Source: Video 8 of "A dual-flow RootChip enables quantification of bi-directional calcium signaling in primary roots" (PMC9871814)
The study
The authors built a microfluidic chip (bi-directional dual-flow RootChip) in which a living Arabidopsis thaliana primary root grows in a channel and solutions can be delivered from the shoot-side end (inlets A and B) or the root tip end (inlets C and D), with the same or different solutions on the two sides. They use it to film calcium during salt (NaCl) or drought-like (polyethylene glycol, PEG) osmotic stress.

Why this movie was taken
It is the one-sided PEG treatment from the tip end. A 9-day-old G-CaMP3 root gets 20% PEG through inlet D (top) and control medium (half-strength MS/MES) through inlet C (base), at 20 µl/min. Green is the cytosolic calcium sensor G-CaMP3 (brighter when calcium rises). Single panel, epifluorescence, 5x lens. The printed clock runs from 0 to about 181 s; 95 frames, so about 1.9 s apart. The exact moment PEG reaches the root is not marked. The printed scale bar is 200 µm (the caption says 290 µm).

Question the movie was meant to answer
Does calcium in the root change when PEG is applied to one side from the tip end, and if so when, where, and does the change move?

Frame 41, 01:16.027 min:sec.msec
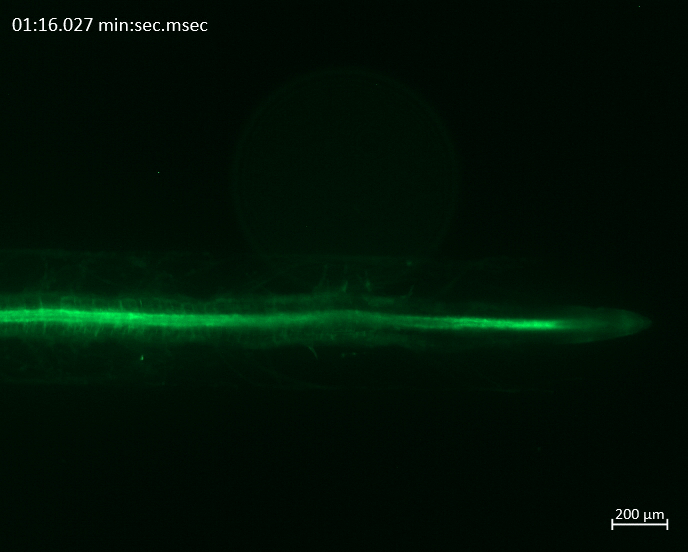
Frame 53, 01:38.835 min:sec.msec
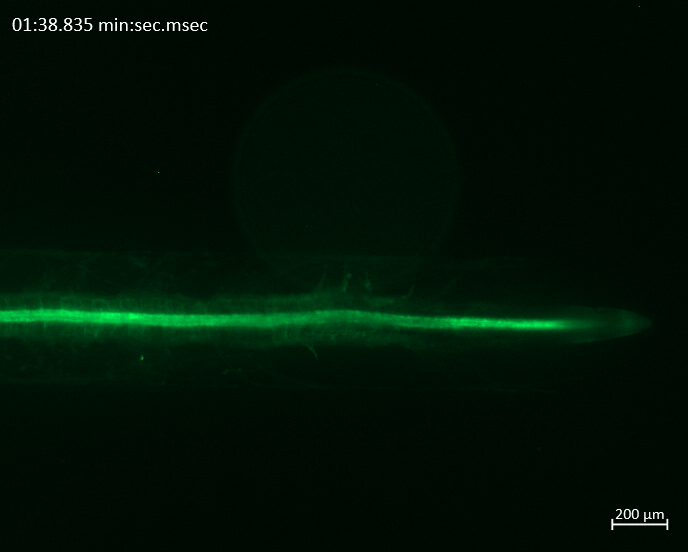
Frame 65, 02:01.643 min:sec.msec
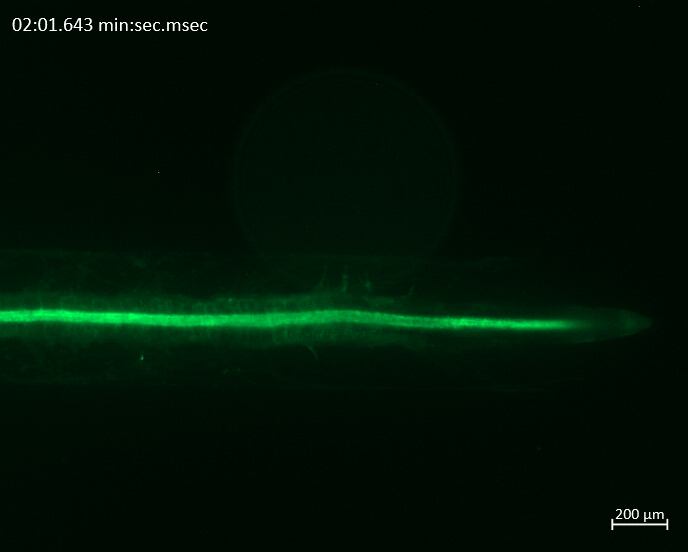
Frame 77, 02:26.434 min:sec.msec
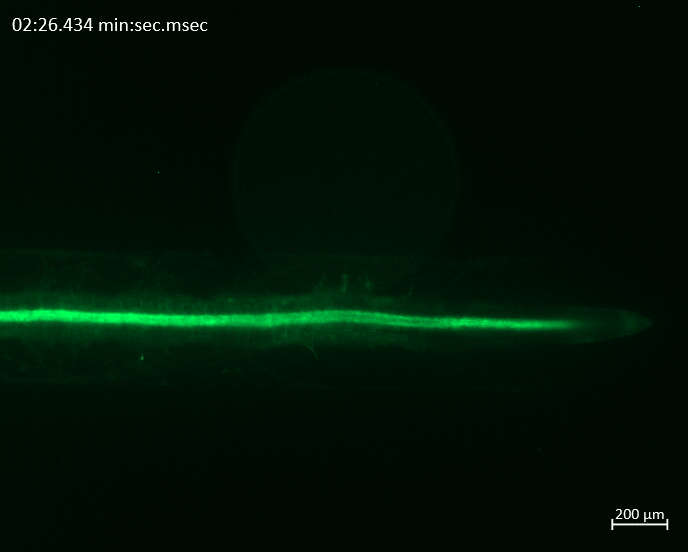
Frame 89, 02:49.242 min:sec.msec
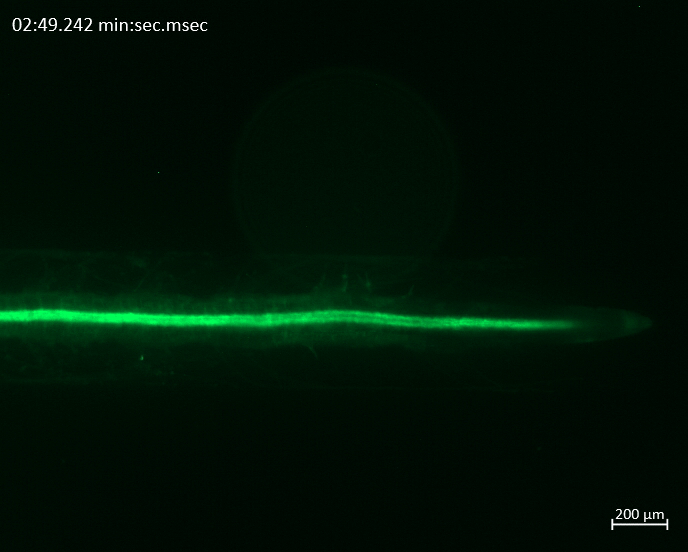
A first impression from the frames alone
A local second outer-cell rise occurs beside the steepest vascular rise. Seen: outlines and bars on this flank become distinct again from about 108 s and fade after about 129 s, while hairs close by do not sharpen alike. The timing and position match the steep rise of the adjacent stele. Inference: the signal may travel outward from stele to epidermis here, the reverse of the earlier inward order, or both may answer a second local water loss. Scattered light from the brighter stele could help reveal the outlines.

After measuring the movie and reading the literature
Root surface cells brighten a second time
In one root given PEG along one side, outer cells about 1.1-1.8 mm behind the tip brightened a second time about a minute after their first rise, within about 5 seconds of one another; what set this off is untested.

The cause of this event is untested: nothing in the movie marks a second PEG pulse, separates cell layers in depth, or blocks calcium entry, and the evidence is one event in one root.

What is seen is solid. After PEG was applied along one side from the tip, outer cells of the differentiation zone brightened, faded, and brightened again. The first rise peaked near frame 31. The second began near frame 58 and raised outline contrast 1.5-fold by frame 61 and 1.7-fold by frames 66-68. It appears in 11 of 19 upper-flank bins, about 1.1-1.8 mm behind the tip. The opposite flank rises weakly in 8 of those 11. The decay is incomplete: in the strongest bin about half of the gain stays.

Scattered light does not explain its strongest part: 3.6 grey levels predicted, 12.7 seen, and the flank then dims while the stele brightens. At x 260-330, however, scatter could supply 3.4 of 5.1. Nearby hairs and channel wall do not sharpen alike; upper hairs gain about 8%. Drift and lamp flicker are too small. I infer a second calcium transient, subject to the limits of a single-wavelength sensor.

The inside-to-outside idea keeps one support: the stele begins a slow rise mostly 15-30 s earlier. But in 0 of 3 stretches of root does its abrupt acceleration lead the flank; in two they coincide within half a frame and in one the flank leads. Widefield overlap makes some of that agreement automatic. All 11 bins reach half-rise within about 5.4 s over about 0.7 mm, whereas a front at the paper's 14.2 um/s would need about 50 s. A shared trigger, either an outside pulse or tissue-wide re-excitation, is my preferred reading at about 0.55.

None of five other movies repeats the burst. Four have smaller second events in a few cells or single bins; the control has none above threshold. Two of the five fields barely reach this zone and a third has low contrast there, so absence is weak evidence.

The paper's Figure 6D kymograph already displays a step at about 110 s in this region, without comment; Figure 5's time points miss it. The plotted panels of Supplemental Figure 4 were not viewed. Repeated root calcium rises are known for aluminium (PMC7503278) and extracellular ATP (PMC6943698). What is left is a modest new detail: where, and how nearly at once, outer cells rise again under one-sided PEG. Confocal sections with a dye in the PEG stream would decide between the readings.

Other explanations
1. Second osmotic or flow pulse (one form of shared trigger), about 0.28. For: near-synchrony; larger on the PEG side. Against: no hair or debris movement, and hairs, which flashed at frames 4-8, do not flash here.
2. Spontaneous or tissue-wide re-excitation (the other form), about 0.27. For: overlapping outlines (r = 0.58, no null); small second events in 4 of 5 other movies. Against: one event in one root, no further large peak before the end.
3. Outward spread from stele to outer cells (first reader), about 0.2. For: the stele's slow rise starts first in the same region. Against: 0 of 3 stretches have the stele's abrupt step leading; no along-root gradient; the flank burst is strongest at x 220-240, whereas stele slope is steepest at x 260-330.
4. Scatter from the stele, about 0.05 for the whole effect. Fails at x 210-260 (3.6 predicted, 12.7 seen) but could supply two thirds of the rise at x 260-330, and was not tested on the lower flank.
5. Focus, lamp or compression artefact, about 0.03.
Remaining 0.17: undecided or mixed.

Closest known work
Nearest opened paper: PMC7503278 (keyword passages), cell-type GCaMP3 root lines. Aluminium gives biphasic signals in surface cells, and biphasic, triphasic or oscillatory ones in the cortical (PEP) line. Same: repeated transients in outer layers. Differs: not PEG. What is left as new: the place and near-synchrony of a second outer-cell rise under one-sided PEG.
PMC9871814 (source, opened): Figure 6D plots the step at about 110 s without comment.
PMC6943698 (keyword passages): biphasic root calcium after extracellular ATP, DORN1-dependent. Differs: ATP; whole-root traces.
PMC5613247 (keyword passages): osmotic and salt calcium in roots; no second peak in the passages returned.
Abstract openings only: PMC10286661 (spatial origin of the biphasic ATP signature, waves, GCaMP3; possibly nearer than any opened paper) and PMC9586480 (vascular calcium waves carried by amino acids).

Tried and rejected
Scatter as the whole cause: fails at x 210-260 and in the decay; remains a partial contributor at x 260-330. Refocus: hairs and wall do not sharpen alike. Drift: under 0.1 px in hair and flank regions near the event; the tip crop's 45-49 px early shift is a mis-registration as the tip brightens. Lamp flicker: about 1.2%, removed. Duplicates: none. Travelling front: no along-root gradient. PEG-side only: rejected, the opposite flank rises weakly in 8 of 11 bins. Full fading by frame 75-76: corrected, about half stays in the strongest bin. My first draft said contrast nearly doubled, quoted only 8 bins for timing, and overlooked the small V3 and V4 double peaks; all corrected. Eight literature searches found no direct match in titles and abstracts.

